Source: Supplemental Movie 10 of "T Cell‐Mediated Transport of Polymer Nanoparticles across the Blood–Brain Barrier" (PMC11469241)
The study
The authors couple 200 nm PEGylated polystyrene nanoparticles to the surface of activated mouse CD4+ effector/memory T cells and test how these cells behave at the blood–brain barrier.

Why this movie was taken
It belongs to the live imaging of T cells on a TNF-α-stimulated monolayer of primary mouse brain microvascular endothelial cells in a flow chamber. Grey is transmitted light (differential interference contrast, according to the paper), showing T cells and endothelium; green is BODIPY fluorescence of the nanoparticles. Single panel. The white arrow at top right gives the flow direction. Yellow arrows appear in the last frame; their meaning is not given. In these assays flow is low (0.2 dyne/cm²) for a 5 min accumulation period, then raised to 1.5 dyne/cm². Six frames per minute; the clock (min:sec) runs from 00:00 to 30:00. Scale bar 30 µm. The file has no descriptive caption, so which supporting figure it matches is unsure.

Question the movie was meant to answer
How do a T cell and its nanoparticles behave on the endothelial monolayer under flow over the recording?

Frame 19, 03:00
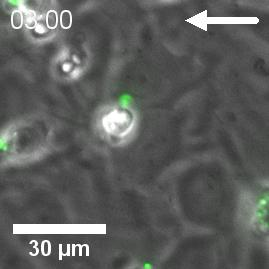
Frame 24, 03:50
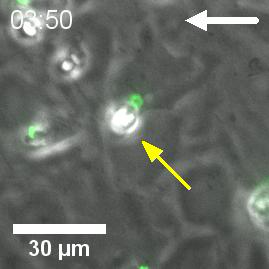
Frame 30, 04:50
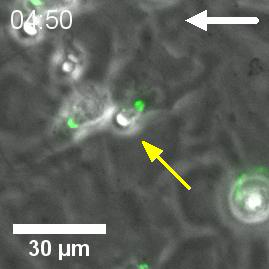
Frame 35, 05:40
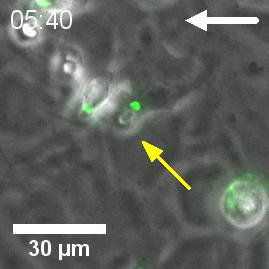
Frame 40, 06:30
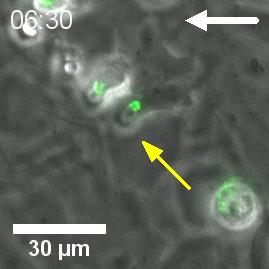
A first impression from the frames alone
The entering protrusion emerges beside the particle-bearing pole, the former rear of the cell. Frames show: at 01:40–02:10 the cluster trails the flattened body. After rounding (03:00–03:50) it sits at the upstream side, and from about 04:00–04:10 the dark lobe grows just beyond it while the bright body shrinks on the other side. The cluster therefore lies between incoming and outgoing parts, not at the trailing tip. Inference: the cell reversed polarity after rounding, or the particle-bearing patch adhered to the endothelium and fixed the entry site. Early cargo capture at the portal would then precede any uropod trapping, a mechanism the simple uropod account does not cover.

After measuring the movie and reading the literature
T cell enters vessel wall beside nanoparticle clump
In one nanoparticle-carrying T cell crossing a blood-vessel cell layer, the first part to slip underneath appears next to the particle clump that had been at its rear; none of four other crossing cells in the same paper clearly repeats this, so the likeliest account is a cell that had turned and rounded up before entering.

The first reader asked whether this T cell enters the endothelium beside its particle-bearing former rear. In this one cell it does; in the four other crossing cells examined, none strictly repeats it and one does so partly. A polarity marker and depth data, which the causal reading needs, do not exist.

When the cell first crawls (01:40-01:50), the cluster trails about 160° from the direction of movement. It then moves round: by 03:20-03:40 it lies up and right of a rounded body, at 61-67°, and by about 04:40-05:00 at about 30°. Against the empty background, new faint edges appear around the cluster from 03:20, and a dark patch touching it grows about fivefold between 04:10 and 05:30 while the bright body shrinks on the other side. From the body, cluster and lobe point the same way within 1-11° over four frames. Drift is negligible. The cluster hardly moves from 04:50 to 07:00, then travels some 7 µm after the cell.

The interpretation is weaker. A change of polarity before entry fits: the body shifts upstream, partly towards the cluster side, between 02:30 and 03:50, before any clear lobe. This remains inference. An anchored patch that fixes the entry site is poorly supported, because the cluster swung before entry and moved again afterwards; yet its two-minute stillness is what such a patch would give.

Other crossings show no fixed rule. In Movie 6, one cell sends lobes all round its body; a second enters sideways, 58-74° from its cluster and about 8 µm away, with the cluster among the last parts above the layer. In Movie 4 the cluster stays at the late end. In Movie 11 lobes appear on more than one side and the cluster ends opposite the submerged mass. Three of these four are by eye, since segmentation failed.

The simplest account is ordinary: a turned, rounded cell probes beneath the endothelium, and the successful probe lay on the particle side. The same T-cell line on the same endothelium sends numerous protrusions across before the nucleus commits (PMC8121105), and such protrusions may be withdrawn when obstructed (PMC5810271).

The source paper shows this sequence as Fig. S11 and reports diapedesis followed by particle dropping, without discussing or measuring entry side; its text has particles at the uropod, crossing last. What is left is a modest caution from one cell: the particle pole need not lie opposite the entering protrusion. A uropod and a front marker imaged in depth across many cells would settle it.

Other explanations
A) Particle-bearing patch adhered to the endothelium and fixed the entry site (about 7%). For: alignment of 1-11° and stationary cluster at frames 30-43. Against: the cluster swings and travels before entry and moves another ~7 µm with the cell at frames 47-61, so any anchorage was temporary; not seen in Movies 4 and 11. Adhesion was not measured.
B) Projection effect (about 13%): the uropod stands above the plane and only appears beside the lobe. For: no z data; the cluster mask is larger at frames 24-29 (160-214 px against about 115 later). This cannot be read as defocus because the green overlay is saturated and overlaps the bright body. Against a passive flow effect: flow is leftward and the cluster lies on the upstream, right side.
C) The dark lobe is another cell or only optical (about 5%). Against: it begins touching the cluster, grows as the bright body shrinks, and continues as the submerged cell outlined by the authors in Fig. S11.
D) The particle pole was never a uropod (low, not quantified). Against: the cluster trailed the moving body, but only in frames 11-12.

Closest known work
Nearest: PMC8121105 (opened by keyword passages): same SJL.PLP7 T cells on pMBMECs; serial electron microscopy shows numerous protrusions through the layer before nuclear insertion, and organelles moving to the rear during diapedesis. Same: multiple probing before a definite entry. Left as new here: only that, in one live cell, the tracked former rear pole lay on the side of the entering lobe.
PMC5810271 (opened by passages): T cells extend protrusions into the subendothelial space; 11 of 40 cells retract them when they meet focal adhesions. Same: exploratory entry limited by the endothelium. Differs: no uropod-to-entry measurement.
PMC6527389 (opened by passages): CD4 T cells move upstream on ICAM-1 even before obvious polarity, and upstream movers cross faster. Same: upstream shift before entry. Differs: no entry geometry.
PMC10431918 and PMC13694715 (abstract openings only): uropod detachment late in leukocyte extravasation. Differ: stage, no cargo.
PMC2928276 and PMC2808253 (abstract openings only): T cells with multiple lamellipodia or unstable uropods after treatment.

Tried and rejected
Cluster width and halo as a height gauge: rejected, since green is saturated and overlaps the bright body. Automatic body/lobe segmentation failed in Movies 4, 11 and Movie 6 first cell, where pre-existing endothelial texture was picked as 'dark'; those three cells are judged by eye only, so their non-repetition is weaker evidence than a measurement. Movie 6 second cell failed in a wide window and was repeated with a tight one. Frames 14 and 20 (passing cells) and main frames 32 onward (body mask captured by a neighbour) are excluded from angles. A kymograph along a fixed axis agrees that the cluster band stays put while the bright body vanishes. Literature searches for polarity reversal at diapedesis returned no direct report in titles and openings; open literature only.

